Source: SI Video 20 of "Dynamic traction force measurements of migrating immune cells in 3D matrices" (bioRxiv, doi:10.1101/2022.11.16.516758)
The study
The authors develop a method (Saenopy) that computes the forces cells exert on a 3D fibre matrix from measured matrix deformations, and apply it to several cell types, including the human natural killer cell line NK92.

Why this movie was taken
It shows one NK92 cell embedded in a 1.2 mg/ml collagen type I gel; no drug treatment is mentioned. Left: bright-field, showing the cell. Right: confocal reflection, showing collagen fibres, unstained. Both are intensity projections of image stacks (123×123×123 µm), one stack per minute; the printed clock runs from 0 to 22 min. Coloured arrows are projected matrix deformations, measured by particle image velocimetry; the colour bar runs from blue (0) to red (1.2 µm or more). The caption does not say which reference state the arrows use. The white dot in both panels is not explained. Scale bar 20 µm. The file also replays consecutive images forward and backward, so some frames repeat and the clock may jump.

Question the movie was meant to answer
How do the cell's position and shape change over time, and does the surrounding collagen deform, and if so when and where?

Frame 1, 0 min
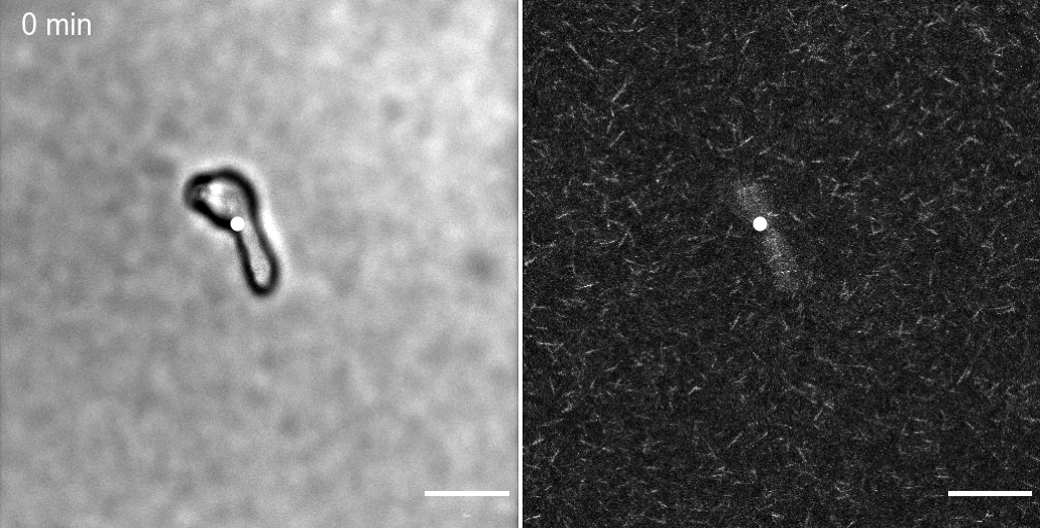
This NK92 cell, from a human natural killer line, sits alone in a collagen I network it must push through or pull on to move. In other work, lymphocytes in 3D collagen usually migrate in an amoeboid way: actin polymerisation extends the front, actomyosin contraction squeezes the body and rear forward, and the nucleus, the bulkiest and stiffest organelle, limits passage through narrow pores. Adhesion to the fibres is typically weak and brief, so it has been uncertain whether such cells pull appreciably on the matrix. The experiment asks this by using the fibres themselves as force reporters: if the cell contracts while gripping them, nearby collagen should move inward, and if it wedges a gap open, outward.

At 0 min the cell is already polarised, just over 30 µm long, with a broad, rounded body joined through a narrower neck to a slim, blunt lobe. The body probably holds the nucleus, though none is resolved. The lobe could be a trailing uropod or a leading protrusion entering a pore; one still image cannot decide. The collagen fibres are short and variously oriented, with no obvious bundling or alignment toward the cell, which gives no sign of strong remodelling. No deformation map is shown for this first stack, so the missing arrows say nothing about whether the cell is already under tension.

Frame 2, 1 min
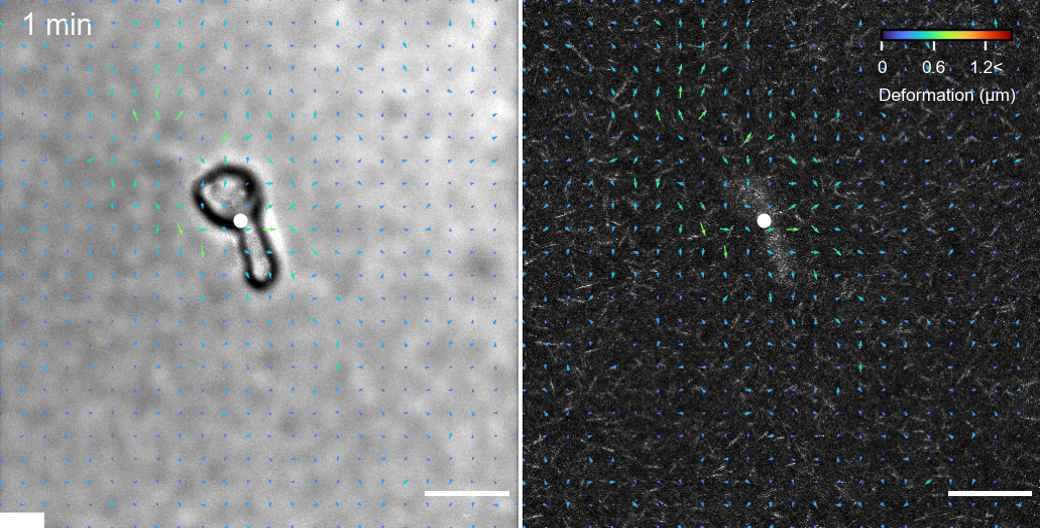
The NK92 cell is creeping body-first: over this minute the top of the body and the tip of the slim lobe both shift about 1 µm in the same direction, and the cell's centre moves about 1 µm, while the gel far away moves no more than 0.2 µm, so stage drift does not explain it. This favours the lobe being a trailing uropod over a leading protrusion, though one small step is weak evidence. The body also rounds up as its lopsided side bulge draws in by 2 µm or so, probably through cortical actomyosin tension, while the neck persists, perhaps where the cell passes through a tight pore.

The collagen hardly moves during this minute. Fibres ahead of and behind the cell shift by less than about 0.1 µm, but those on one flank of the body and neck move 0.2–0.3 µm away from it, as if the rounding body wedges them aside. The drawn arrows reach 0.6–0.7 µm, many pointing outward, far more than the fibres travel from 0 to 1 min. They must therefore be measured against some other state than the previous image, and most of their length cannot be taken as new pushing. There is no coherent inward pull yet.

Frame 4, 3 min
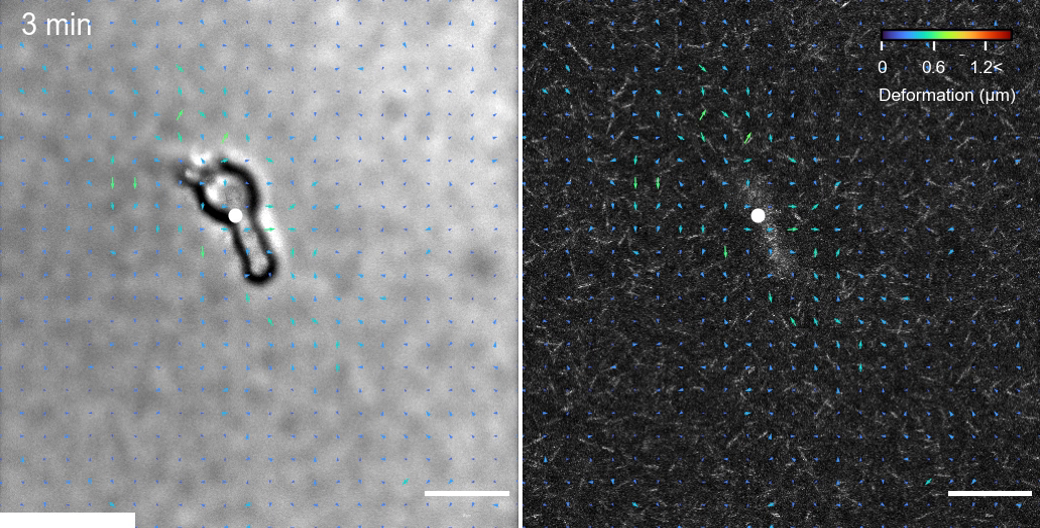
The NK92 cell has opened a new leading edge at the end of its body opposite the slim lobe. Between 2 and 3 min a small, irregular protrusion a few micrometres long appears there and the body narrows, as if cytoplasm were being directed into it. It is probably a ruffled, actin-driven extension or a cluster of blebs probing the next pore; bright-field cannot separate these. Meanwhile the lobe's tip has advanced only about 1 µm in the same direction since 1 min, which strengthens the reading of the lobe as a trailing uropod. The front is extending faster than the rear follows.

The collagen begins to answer, faintly. Since 1 min the fibres ahead of the new front have moved about 0.2 µm toward the cell, and those behind the lobe about 0.1 µm, also toward it, while fibres far away stay within the measurement scatter of roughly 0.05 µm. Behind the lobe a few modest arrows now point inward, and the outward-pointing patch ahead of the body has weakened. This looks like the first, weak stage of a pull from both ends, beginning as the protrusion forms, though the movement is only a few times larger than the scatter.

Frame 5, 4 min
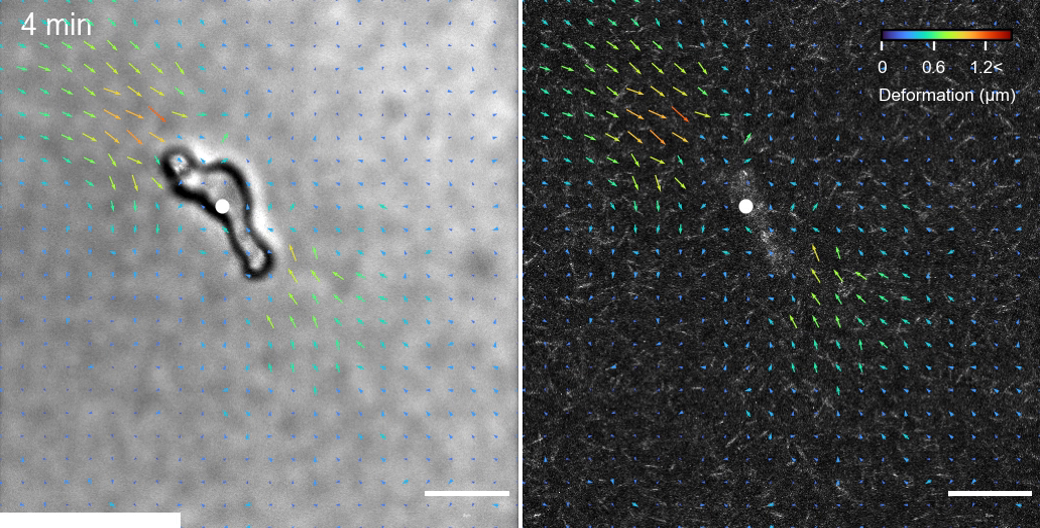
The NK92 cell now grips the collagen at both ends and pulls it inward. Within this minute, fibres ahead of the new front shift toward the cell by up to about 1 µm, over a region reaching tens of micrometres into the gel, while fibres behind the lobe shift the opposite way, also toward the cell, by up to about 0.8 µm. Fibres alongside move little, so the cell acts as a contractile dipole along its long axis. Relaxation of the earlier, weaker outward displacements would hardly produce this larger, two-sided pattern, so the inward arrows behind the lobe at 3 min were probably its onset.

Meanwhile the ragged protrusion becomes a smooth, rounded knob, advancing about 4 µm and joined to the narrowing body by a waist; the lobe tip barely moves. Probably actomyosin contraction between front and rear anchors is drawing the body, perhaps with its nucleus, into a tight pore. Neither myosin, nucleus nor pore is visible here.

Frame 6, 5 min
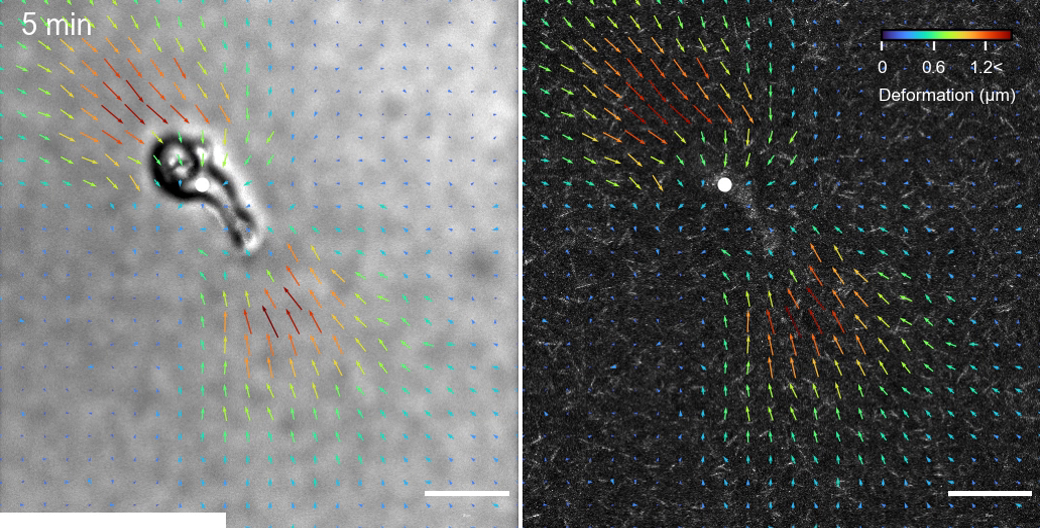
The NK92 cell now contracts harder and shifts its bulk forward. The small knob swells from about 8 µm to 12–15 µm across, while the former body behind it thins into a stalk. Cytoplasm, probably with the nucleus, has therefore passed through the waist, which fits a squeeze through a narrow pore, though neither nucleus nor pore is resolved. The phase has also flipped: the front advances only about 3 µm, while the lobe tip retracts about 7 µm, confirming it as the trailing uropod.

The two-sided inward pull intensifies, with fibres ahead and behind reaching at least 1.2 µm and fibres flanking the new front also drawn in. The uropod moves much farther than the fibres behind it, so it is probably slipping past or shedding contacts while still bearing load. Those fibres peak 15–20 µm behind the tip, suggesting that tension spreads through the connected network; attachment points are not visible.

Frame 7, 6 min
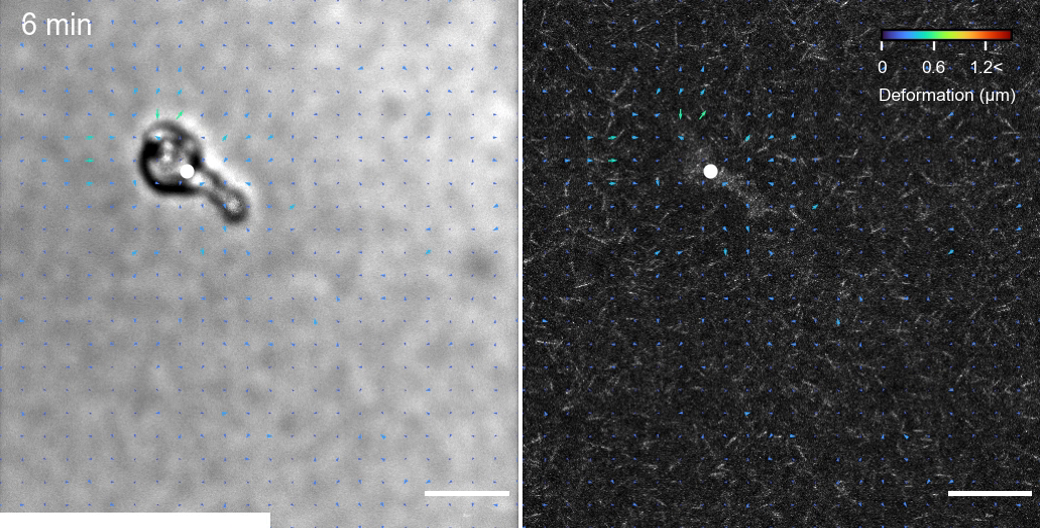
The NK92 cell completes most of its forward transfer as it lets go of the collagen. The front body fills out to about 16 µm across and advances another 3 µm or so, and the cell's centre is now about 17 µm from its starting point. The uropod moves about 6–7 µm in the same direction, shortening the thin stalk, and its end rounds into a bulb. Rear cytoplasm is probably still being squeezed forward by cortical actomyosin through a remaining constriction, though neither is resolved.

The fibres spring back within this single minute. Those ahead of and behind the cell move outward, typically by 0.4–0.6 µm and in places by 0.9 µm. Behind the cell they return to about where they were before the pull; ahead, roughly 0.2 µm of inward displacement remains. The collapse of the arrows, to at most about 0.55 µm, is therefore real recoil against a fixed reference and not just a halt in pulling, and most of the deformation was elastic. Because the two ends pulled against each other, losing one grip would unload both, as would relaxation of the cell; the movie does not tell which came first. In fibroblasts in soft fibre matrices, failure of the rear adhesions likewise gives sudden matrix recoil with a jump of the body (PMC6414652). That fits the uropod's rapid advance here, but adhesions are not visible.

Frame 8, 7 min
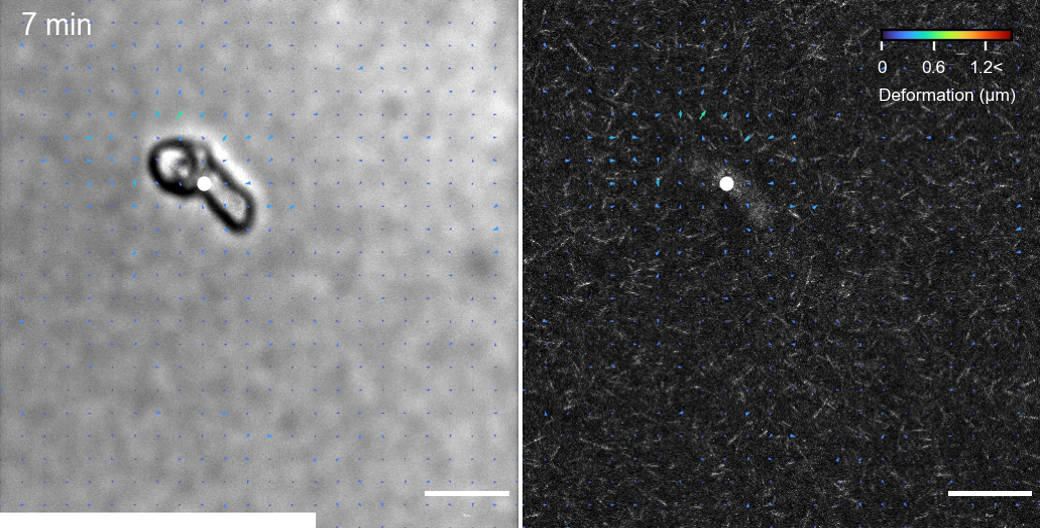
The NK92 cell reverses part of its forward transfer. The front body shrinks from about 16 to 13 µm across and its edge draws back about 3 µm, while the thin stalk widens to roughly 9–10 µm and merges with the bulb into one broad lobe whose end moves 2–3 µm rearward. The cell's centre falls back about 5 µm in one minute, nearly as fast as it had advanced. Cytoplasm has probably flowed back through the waist, which would fit cortical contraction at the front or a relaxing rear cortex. Whether polarity is switching or the cell is merely oscillating is still open, and some apparent swelling could reflect rotation of the cell.

The collagen stays quiet during this reversal, with arrows mostly about 0.2 µm and only one or two near 0.5 µm by the front body. The fibres themselves move less than about 0.1 µm. Those ahead still sit slightly inward of their later resting place and are creeping back out, so either the gel is finishing its relaxation or a weak front grip is fading. Reshaping here apparently needs no strong pull on the network.

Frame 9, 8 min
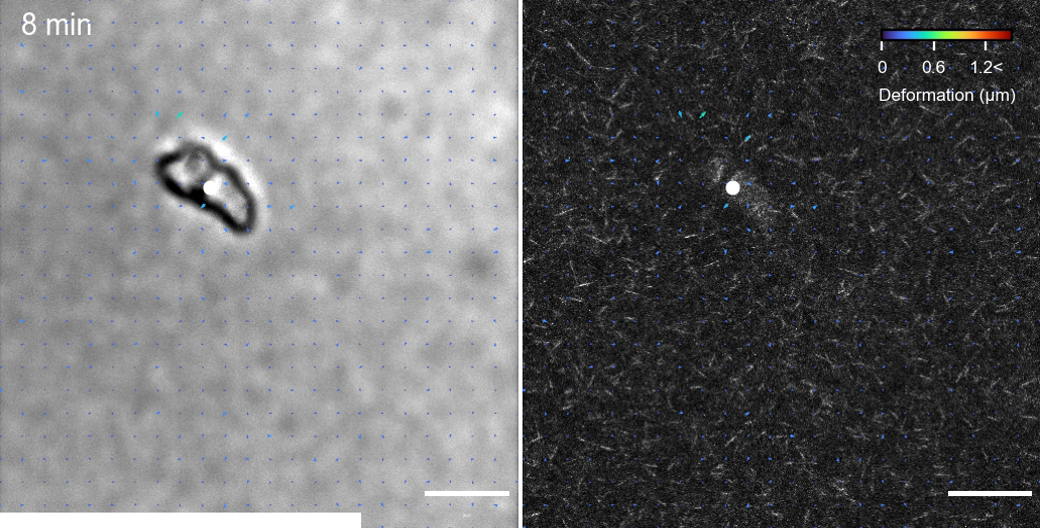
The NK92 cell keeps withdrawing its front and evens out into a single compact wedge, and its centre has now given back about 6 µm of the advance it had made by 6 min. The front edge draws back another 2–3 µm and loses its round outline, becoming blunt and angular. The rear lobe broadens slightly while its end stays nearly still, and only a shallow indentation remains of the waist. Cytoplasm is probably still flowing back from the front. The cortical tension that sustained the round front has perhaps fallen or spread evenly, or fibres may be shaping the corner; cell rotation could also contribute. A stalled rear fits a pause or loss of polarity better than a committed reversal.

The collagen is quieter still. A few arrows persist ahead of and beside the front, the largest just under 0.5 µm, mostly where they were at 7 min. The fibres ahead, followed directly, move outward by less than 0.1 µm over this minute, still easing back from the earlier pull, and those behind are at rest. There is no sign of a new inward pull, so the cell is rearranging itself without detectable contractile loading.

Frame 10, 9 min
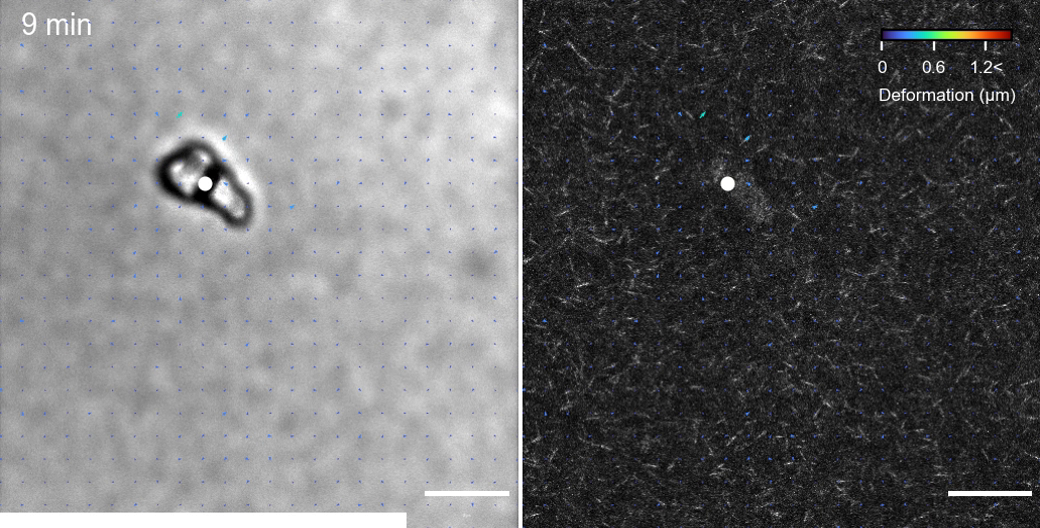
The NK92 cell re-forms its front body and waist, so the 8 min wedge was a brief pause and the original polarity seems to have survived. The angular front rounds out to roughly 14–15 µm across with little net advance, while the rear lobe narrows from about 11 to 8 µm and its end draws forward 1–2 µm. Cytoplasm has therefore probably moved forward again, driven by renewed cortical actomyosin tension at the rear. A dark band now crosses the waist. It may be a contractile ring or a fold of membrane pressed by a collagen constriction, but rotation of the cell could also produce it, and no actin or pore is visible.

The collagen does not answer this reshaping: the few arrows ahead of the front persist at about 0.5 µm or less, still pointing outward, and the others have faded. As at 7 min, the cell shifts its contents without detectable pull on the network, though weak forces could escape this measurement.

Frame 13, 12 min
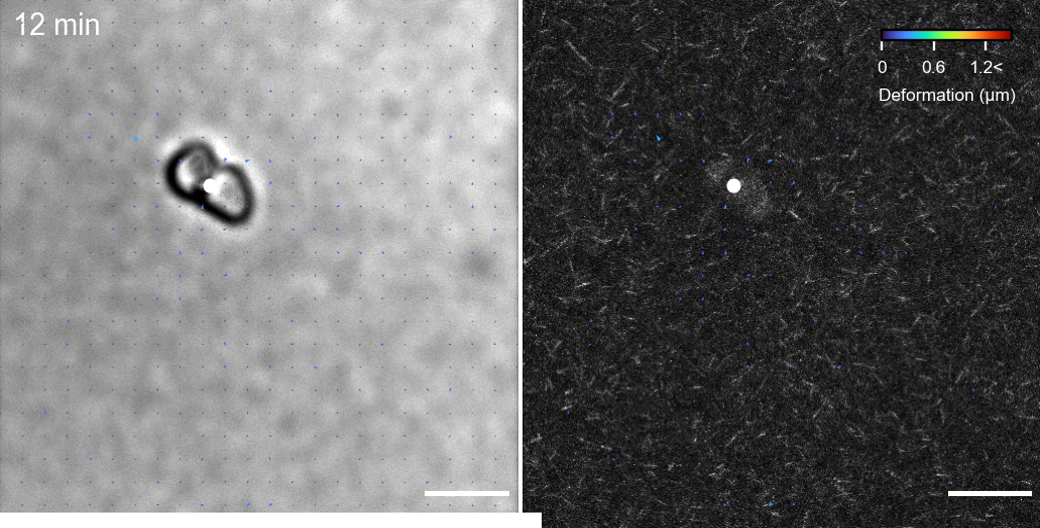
The NK92 cell shifts its volume rearward again with little travel. The rear lobe swells from about 8 to 12 µm across with its end staying within about 1.5 µm, while the front body narrows and, mainly between 10 and 11 min, draws back 1–2 µm. Cytoplasm has probably flowed back through the waist, though cell rotation could contribute. This weakens my 9 min suggestion that the original polarity had survived: back-and-forth exchange without a stable front fits better.

The dark waist band gives way to a cleft on one flank, leaving two similar lobes. A collagen strand may indent that side, or the cortex may contract locally; neither is resolved.

The collagen becomes quieter still. The outward arrows ahead of the front fade by 11 min, and nearly all those left are about 0.2 µm or less, with no inward pattern. The fibres near both ends stay within about 0.05 µm of where they were at 9 min, which is no more than the scatter far from the cell. The network has thus settled at its resting position and the cell reshapes without detectable new pulling.

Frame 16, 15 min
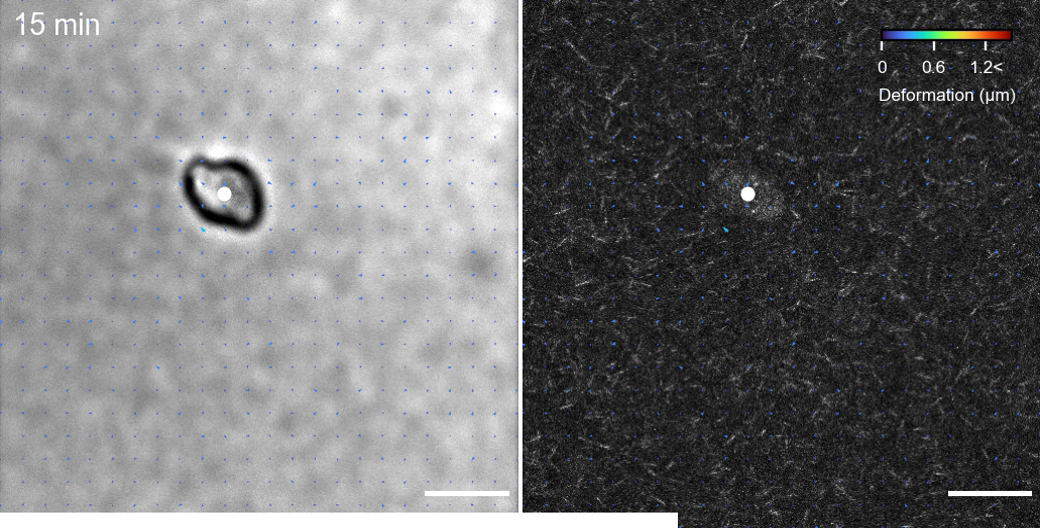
The NK92 cell swings forward once more, then backs out and draws its whole volume toward its former rear. By 13 min the front lobe swells and gains about 1 µm while the rear shrinks. By 14 min this has reversed, and by 15 min the cleft is gone and the cell is a compact oval with only a small corner left at the old front. From 13 to 15 min the old front withdraws about 5–6 µm, while the rear end pushes out 3–4 µm and the cell's centre backs up by about 5 µm. This is therefore net backward translation, not just the exchange I described at 12 min, though whether polarity has switched lastingly is unclear. Probably cortical contraction emptied the front lobe back through the constriction. Rotation could account for some of the rounding, but not the shift.

The collagen shows no two-sided pull during this retreat. Only one flank site reaches about 0.4 µm, and the other arrows are small and mixed, including far away. Backing into already occupied space may need little traction.

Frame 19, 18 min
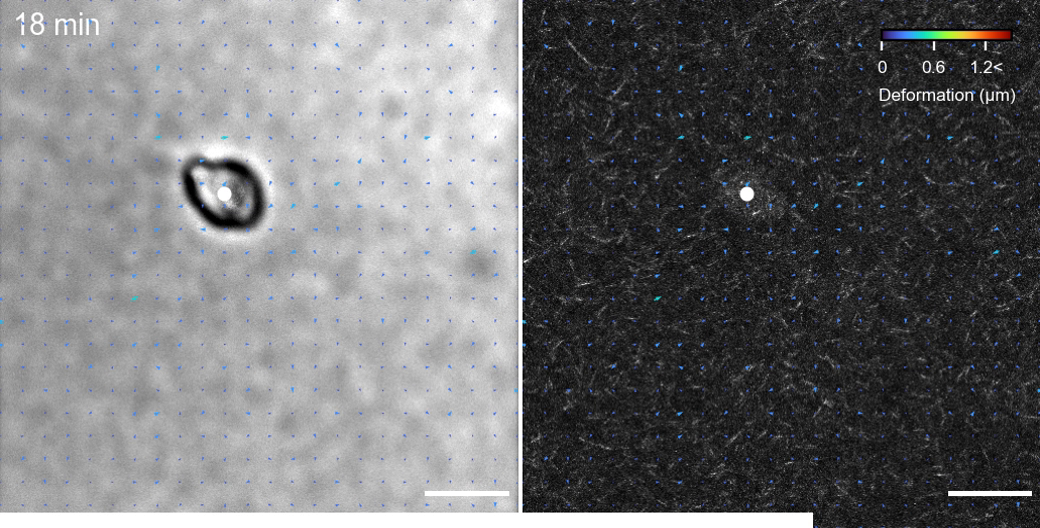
The NK92 cell stalls after backing out. It remains a compact oval about 20 µm long, and its former rear end stays within about 1 µm of its 15 min position. Only the corner at the old front changes: it rounds off at 16 min, then sharpens again by 18 min, regaining 1–2 µm beside a shallow notch. Probably the cortex is under fairly even tension while weak, local actin protrusion or blebbing probes the old opening, though slight rotation could also produce the corner. The retreat has therefore not become sustained migration in the opposite direction, and a lasting polarity switch now looks less likely.

Collagen arrows become slightly larger and more numerous, but most are still only about 0.2 µm, few exceed 0.3 µm and none reaches 0.5 µm. They spread across the gel with mixed directions and no convergence on the cell. The fibres themselves have moved less than 0.1 µm over these minutes, near the cell as well as far from it. The growing arrows are therefore better read as accumulating measurement error or very slow gel relaxation than as traction.

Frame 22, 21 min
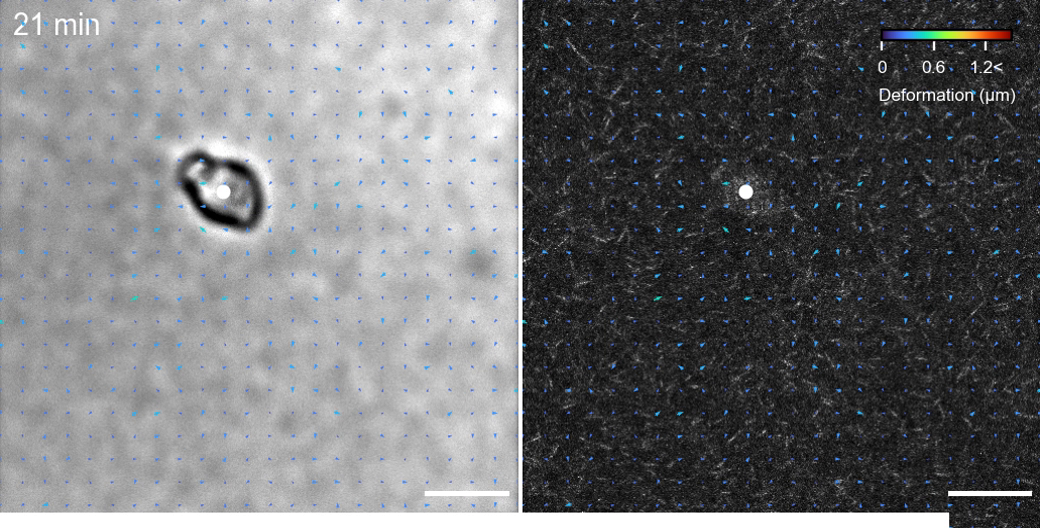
The NK92 cell pushes out again at its old front, supporting the reading that the retreat never became a lasting polarity switch. At 19 min the notch beside the corner is more marked, and by 20 min the outline is smoother. Within the next minute a rounded knob roughly 6–8 µm across emerges, set off by an indented waist and gaining about 2 µm. The opposite end stays within about 1 µm, so this is local extension, not travel. Its rapid appearance and round outline suggest cytoplasm pressed by cortical tension into a bleb, or into the old opening between fibres, though an actin-driven lobe remains possible.

The knob resembles the one at 4 min, but here the collagen shows no two-sided inward pull: between 20 and 21 min the fibres ahead of and behind the cell move no more than those far away. Arrows grow more numerous across the gel, mostly 0.2–0.3 µm and rarely above 0.4 µm, mixed in direction and just as common far from the cell, so accumulating measurement error or slow gel relaxation still fits better than traction. Protrusion alone apparently does not require strong gripping.

